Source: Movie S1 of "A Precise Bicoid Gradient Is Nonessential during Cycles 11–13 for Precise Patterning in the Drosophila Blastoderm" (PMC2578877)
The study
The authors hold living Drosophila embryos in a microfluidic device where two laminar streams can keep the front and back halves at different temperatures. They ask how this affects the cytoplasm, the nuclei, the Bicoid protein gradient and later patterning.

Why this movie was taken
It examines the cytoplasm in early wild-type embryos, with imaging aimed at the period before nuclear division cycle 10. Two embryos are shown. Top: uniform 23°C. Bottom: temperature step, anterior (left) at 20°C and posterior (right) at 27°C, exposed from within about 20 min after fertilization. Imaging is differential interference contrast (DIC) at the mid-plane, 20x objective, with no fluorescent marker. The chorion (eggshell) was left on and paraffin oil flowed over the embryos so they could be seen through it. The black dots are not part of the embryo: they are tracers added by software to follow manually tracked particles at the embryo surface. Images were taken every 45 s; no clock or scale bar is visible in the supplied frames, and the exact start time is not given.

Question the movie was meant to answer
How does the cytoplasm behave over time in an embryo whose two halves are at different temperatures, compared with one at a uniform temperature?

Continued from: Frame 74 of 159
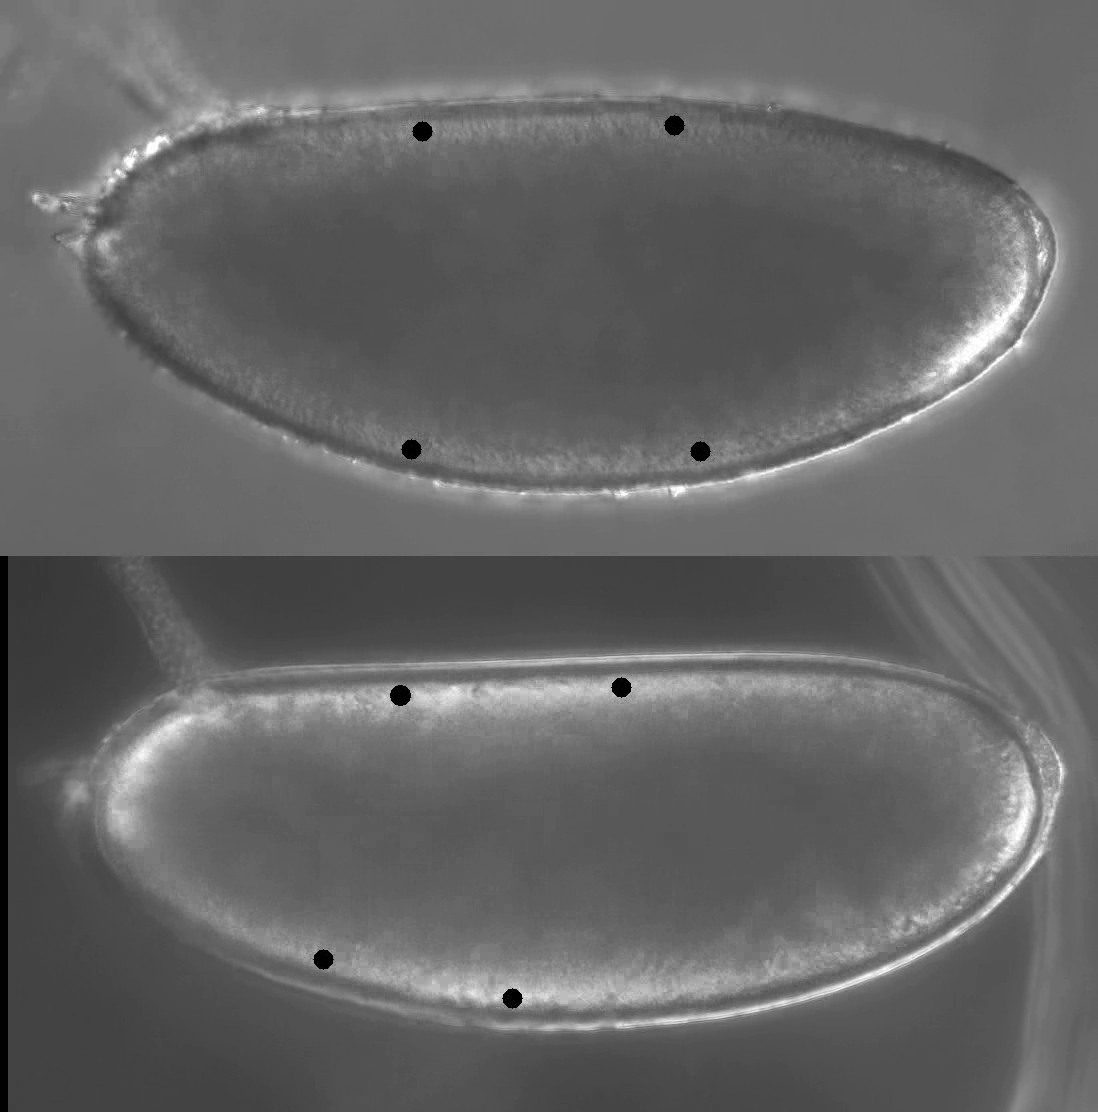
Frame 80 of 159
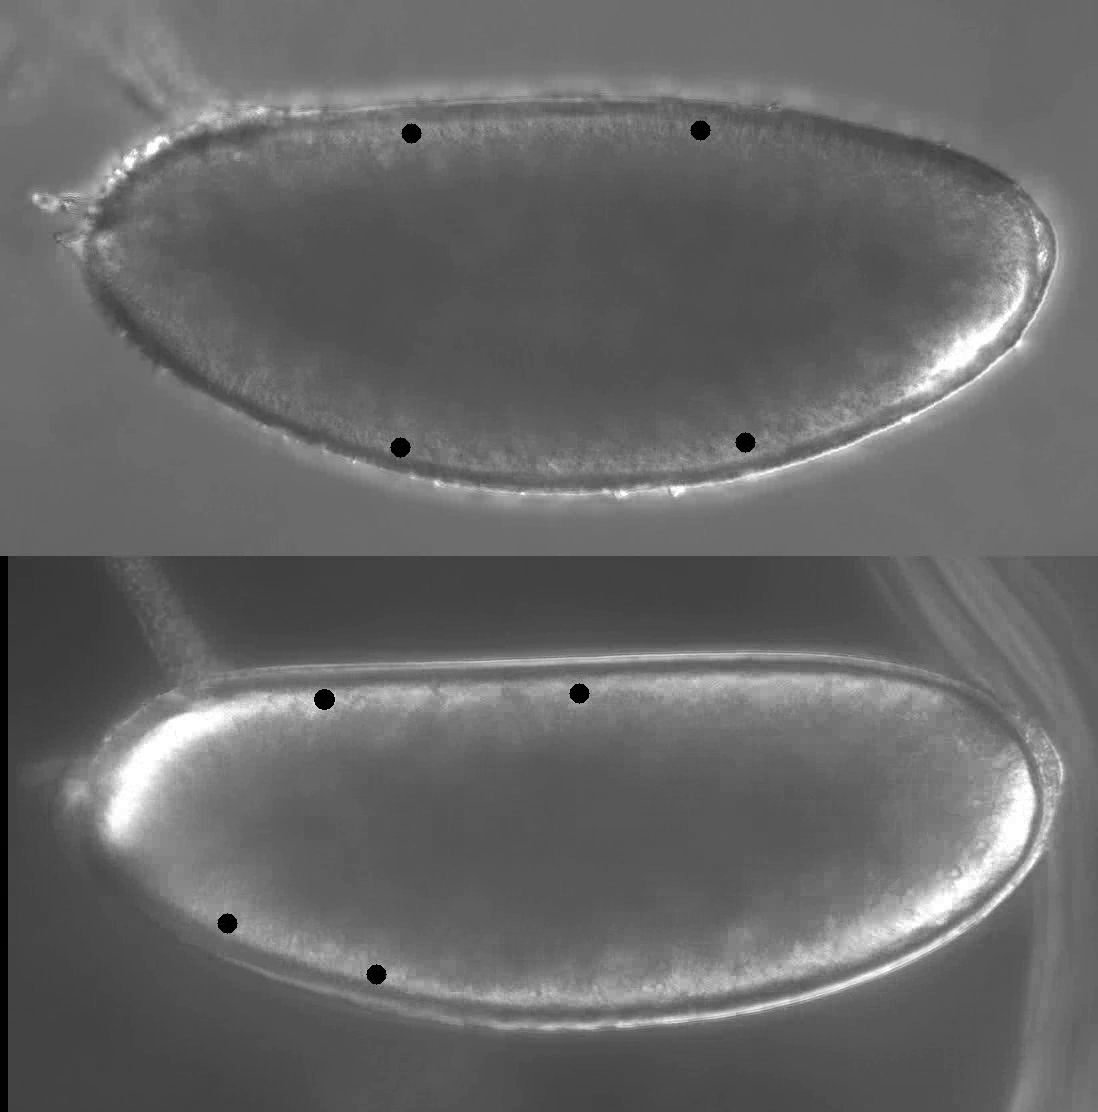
The stepped embryo completes its anterior stroke and reverses, the turn once more starting in the warm half. Surface texture in the posterior third, which no particle now samples, starts back toward the warm pole about 2 min in, and mid-embryo turns 1-2 min after it. The particles, all now at or anterior to mid-embryo, reverse after about 3-4 min, the dorsal trailing one first, and move posteriorly by 2-3% of embryo length, although a focus change makes that last step uncertain. Their nearly joint turn therefore reflects where they sit, not a lost phase offset between the halves.

The ventral trailing particle advances another 7% in the first 45 s, about twice as far as its neighbouring surface, so it has probably slipped onto different material and now marks surface about 10% of embryo length anterior to where it should be. Bright cytoplasm builds into a thick anterodorsal cap while the posterior flank also brightens late, as expected if warm surface already flows poleward as cool surface still arrives anteriorly. Yolk in the anterior half moves posteriorly by 5-8%, against the surface.

The 23°C embryo relaxes smoothly: its surface spreads poleward by about 1% anteriorly and 3-5% posteriorly, the posteroventral side starting first.

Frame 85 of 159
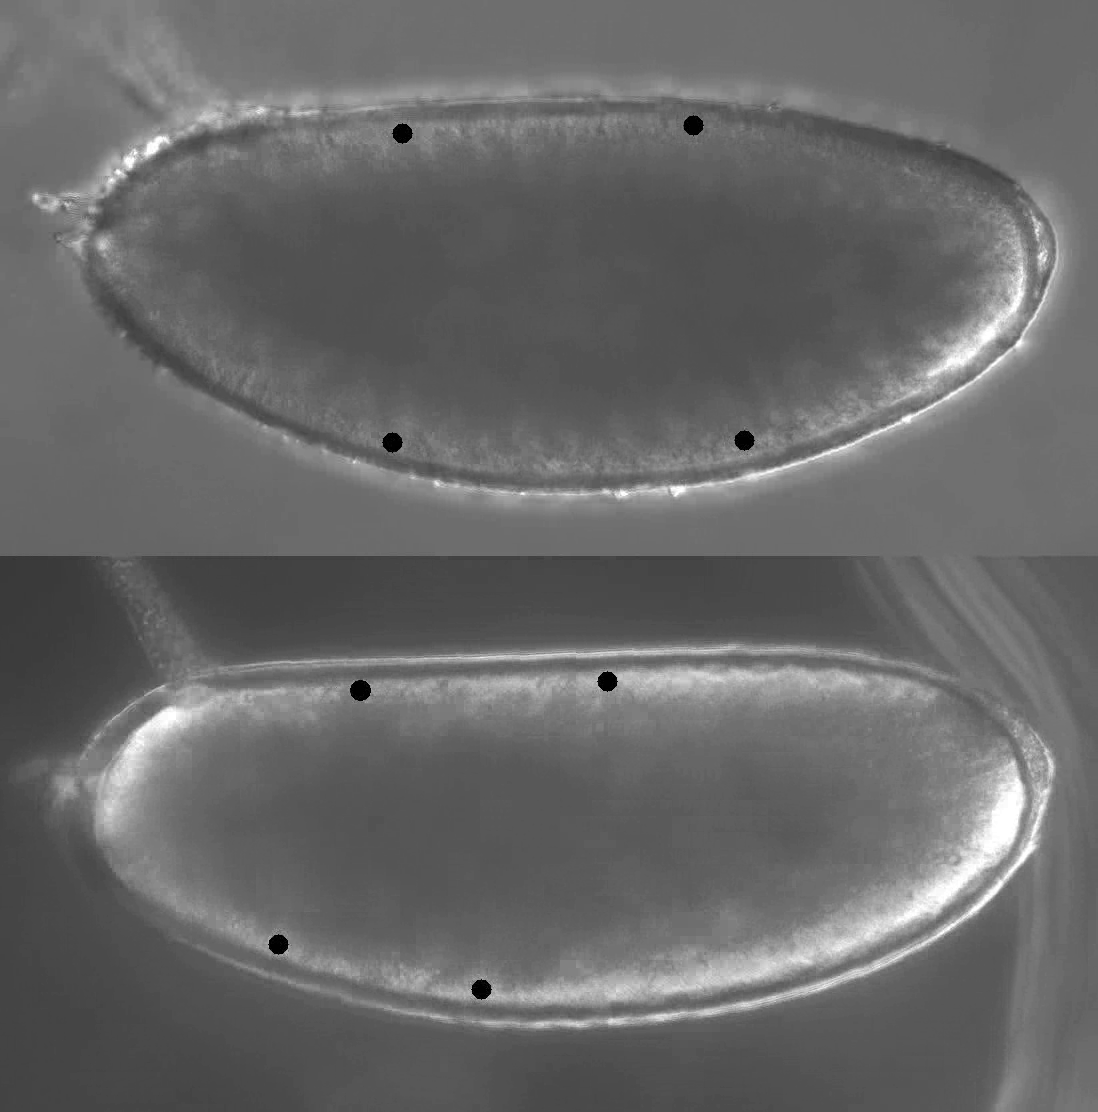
The stepped embryo continues its posterior surface stroke, with the yolk beneath returning anteriorly by about 3-5% along most of its length. All four particles lie at or anterior to mid-embryo, so they now report mainly the cool surface: the dorsal pair advances 4-5% of embryo length with nearly constant spacing, the anteroventral particle about 6%, and the trailing ventral one about 12%. That last figure is uncertain, because the ventral surface around it appears to move only about half as far and the embryo also slides and changes focus here. The cool cortex is probably contracting inward as the warm cortex relaxes, or is being dragged behind it. Bright anterodorsal cytoplasm thins, abruptly at the end when focus shifts, while the posteroventral flank thickens, consistent with surface transport.

The 23°C embryo contracts slightly and relaxes: its surfaces converge by about 1% per half, then the anterior surface turns poleward, and the posterior follows within 45-90 s. Small local timing differences thus exist at uniform temperature, without causing large end-to-end transport.

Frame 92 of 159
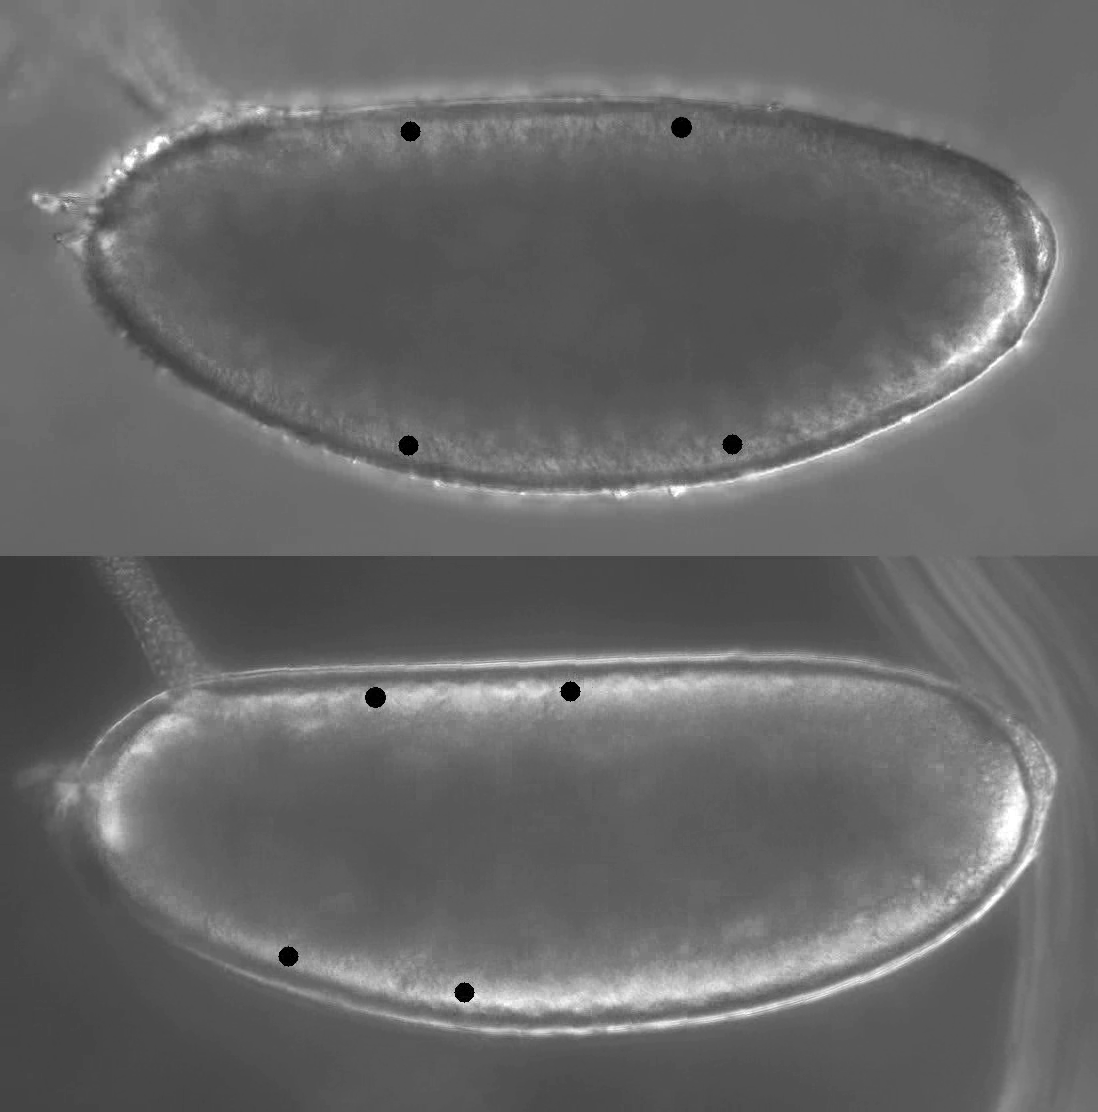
The stepped embryo's two halves draw inward together before the cool cortex turns back, repeating the staggered contraction seen earlier. The warm end leads: posterior surface texture turns anteriorly in the first minute and moves about 5-6% of embryo length. The trailing particles, dorsally at mid-embryo and ventrally already in the cool half, follow within 45-90 s and creep anteriorly by about 4%. The leading cool surface keeps advancing posteriorly, by 4% ventrally and 2-3% dorsally, so both halves close on mid-embryo for about 2-4 min. Opposed motion supports active contraction on both sides, and the yolk does the reverse, moving posteriorly by 4-6% in the posterior half and anteriorly by 2-4% in the anterior half. The cool ventral surface then reverses about 1.5-2 min before the cool dorsal one, which turns only at the end, so the offset also varies around the circumference. Relaxation of cool cortex while warm cortex still contracts probably restarts end-to-end flow. Bright cytoplasm thins at the anterodorsal pole and posteroventral flank and builds along mid-embryo, as inward surface flow predicts.

The 23°C embryo pauses, then contracts nearly symmetrically: all four particles move inward by 1-2%, with almost no net drift.

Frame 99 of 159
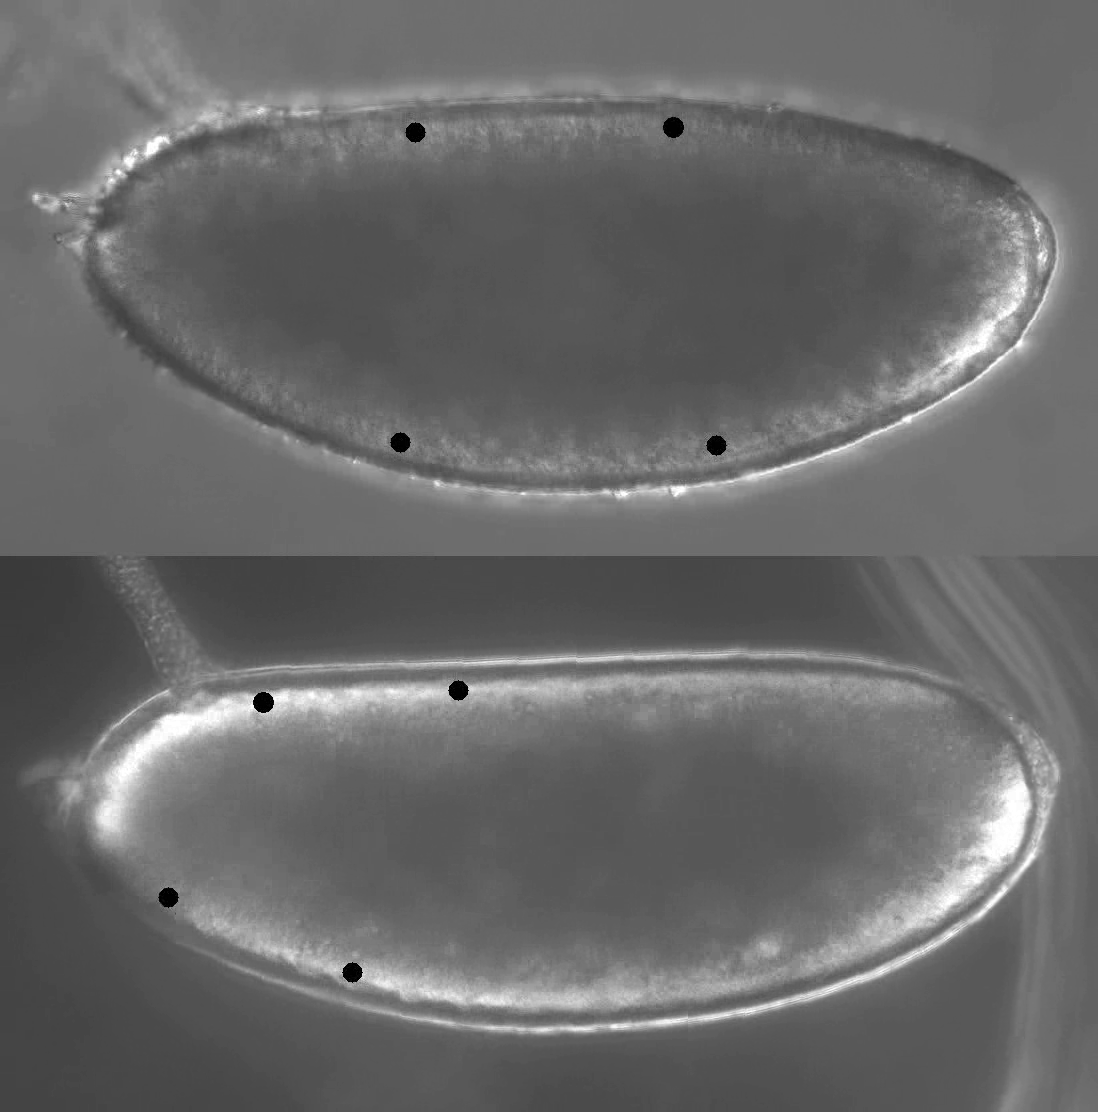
The stepped embryo's cool half now streams toward the cool pole, while its warm end has already begun the opposite flow. All four particles lie in the cool half by the end and run anteriorly by 12-14% of embryo length in about 5 min; the dorsal pair keeps nearly constant spacing and slows in the last 90 s, while the ventral pair keeps moving. The ventral gap widens slightly as the leading particle rounds toward the pole, so simple pushing from behind is unlikely; relaxing cool cortex probably yields.

Behind the particles, surface texture near the posterior end turns poleward within about 2 min, covering about 4% dorsally and almost nothing ventrally, and the turn reaches mid-embryo near the end. The warm cortex is therefore probably relaxing already, and leads the next stroke as it led earlier ones.

Bright cytoplasm builds a thick anterodorsal cap, and the posterior pole and flank brighten late, as surface flow toward both ends predicts; yolk in the anterior half moves posteriorly beneath the incoming surface.

The 23°C embryo finishes a contraction of about 1-2% and begins relaxing, anteroventrally first.

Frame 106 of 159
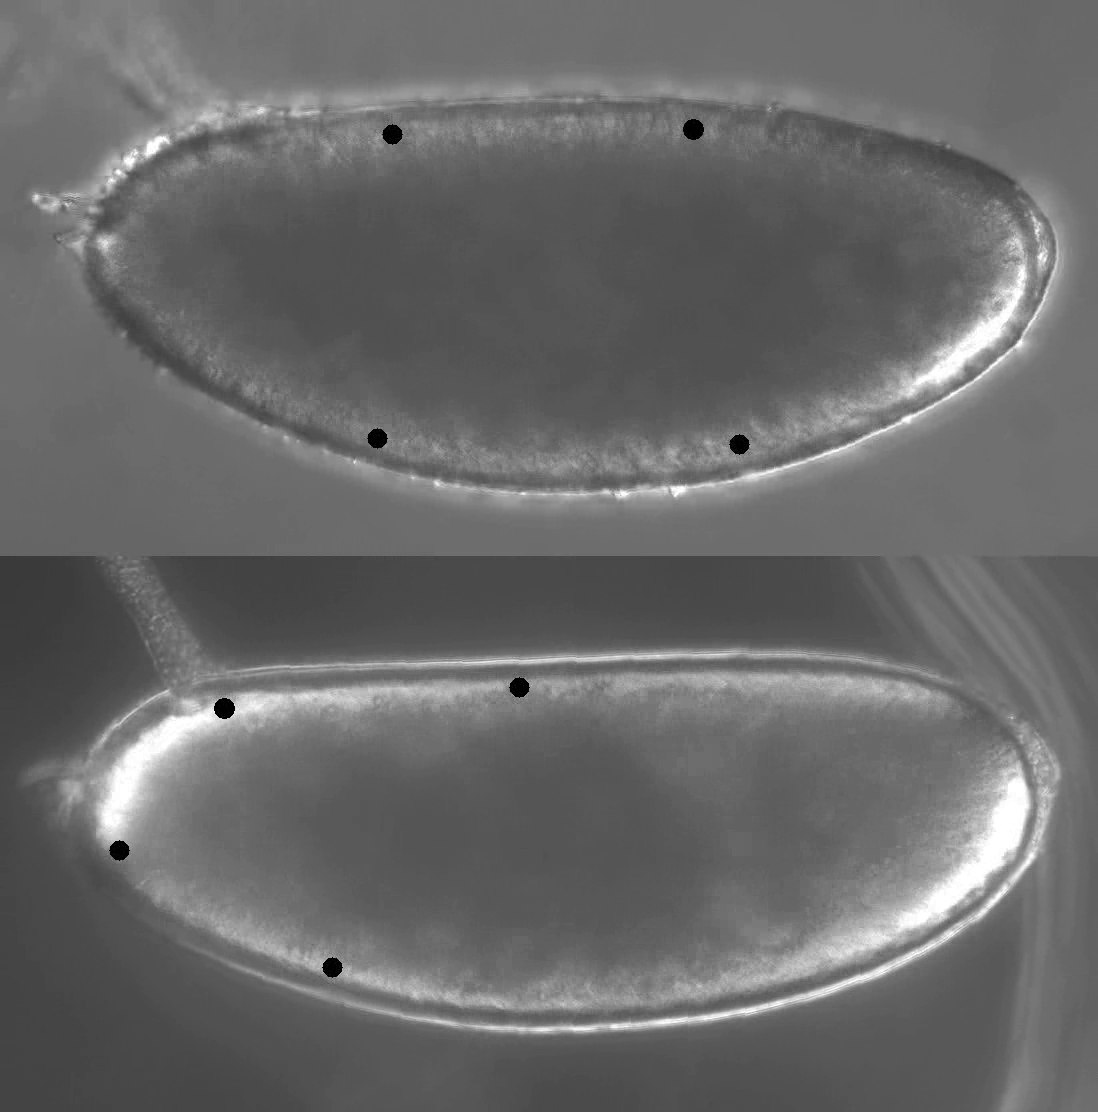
The stepped embryo's surface now flows apart toward both poles, probably because its two cortical halves relax at overlapping times. The warm half, which no particle samples, moves poleward by about 4-7% of embryo length. The trailing dorsal particle, still in the cool half just anterior to mid-embryo, has already turned and accelerates posteriorly, covering about 6% in 5 min. The leading particles keep moving toward the cool pole, by about 4% dorsally, stalling in the last 90 s, and 7% ventrally, still advancing. The trailing ventral particle creeps 2% anteriorly, then halts. Pushing cannot separate neighbouring surface like this; cool cortex must be yielding, perhaps also pulled from the warm side.

Bright cytoplasm thickens at both poles and the posteroventral flank, as this parting flow predicts, and yolk in the posterior half returns anteriorly by 5-9%.

The 23°C embryo also relaxes, almost mirror-symmetrically, spreading about 2% per half. The dorsal side then pauses, while the posteroventral surface turns back about 1%, possibly starting another contraction.

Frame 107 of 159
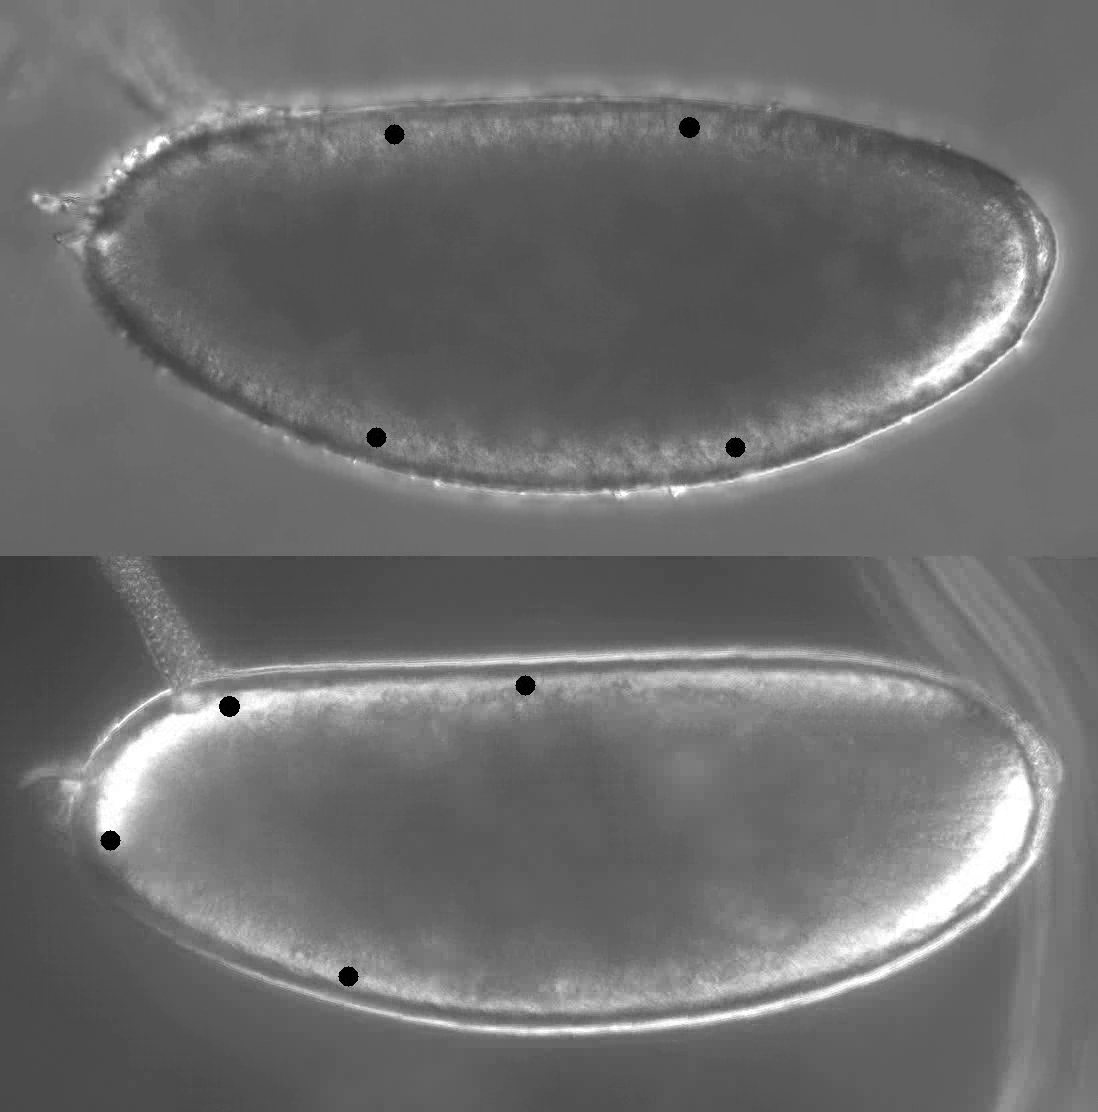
The stepped embryo begins its next posterior stroke in these 45 s, with different parts of the cortex turning at different moments. On the ventral side, the trailing particle, which had just halted in the cool half, reverses and moves posteriorly by almost 2% of embryo length, while its leading partner still rounds the anterior pole by over 1%. On the dorsal side, both particles move posteriorly by only about 0.5%, so the leading one's stall is ending in a possible turn. Anterior polar cortex is probably still relaxing as cortex nearer mid-embryo is drawn posteriorly, by its own contraction or by a pull from the warm side.

The whole image brightens and refocuses here, so the brighter poles cannot be read as more cytoplasm arriving.

The 23°C embryo's posterior surface moves inward by 0.3-0.5% and its anterior surface barely moves. This tentatively supports the contraction suspected earlier.

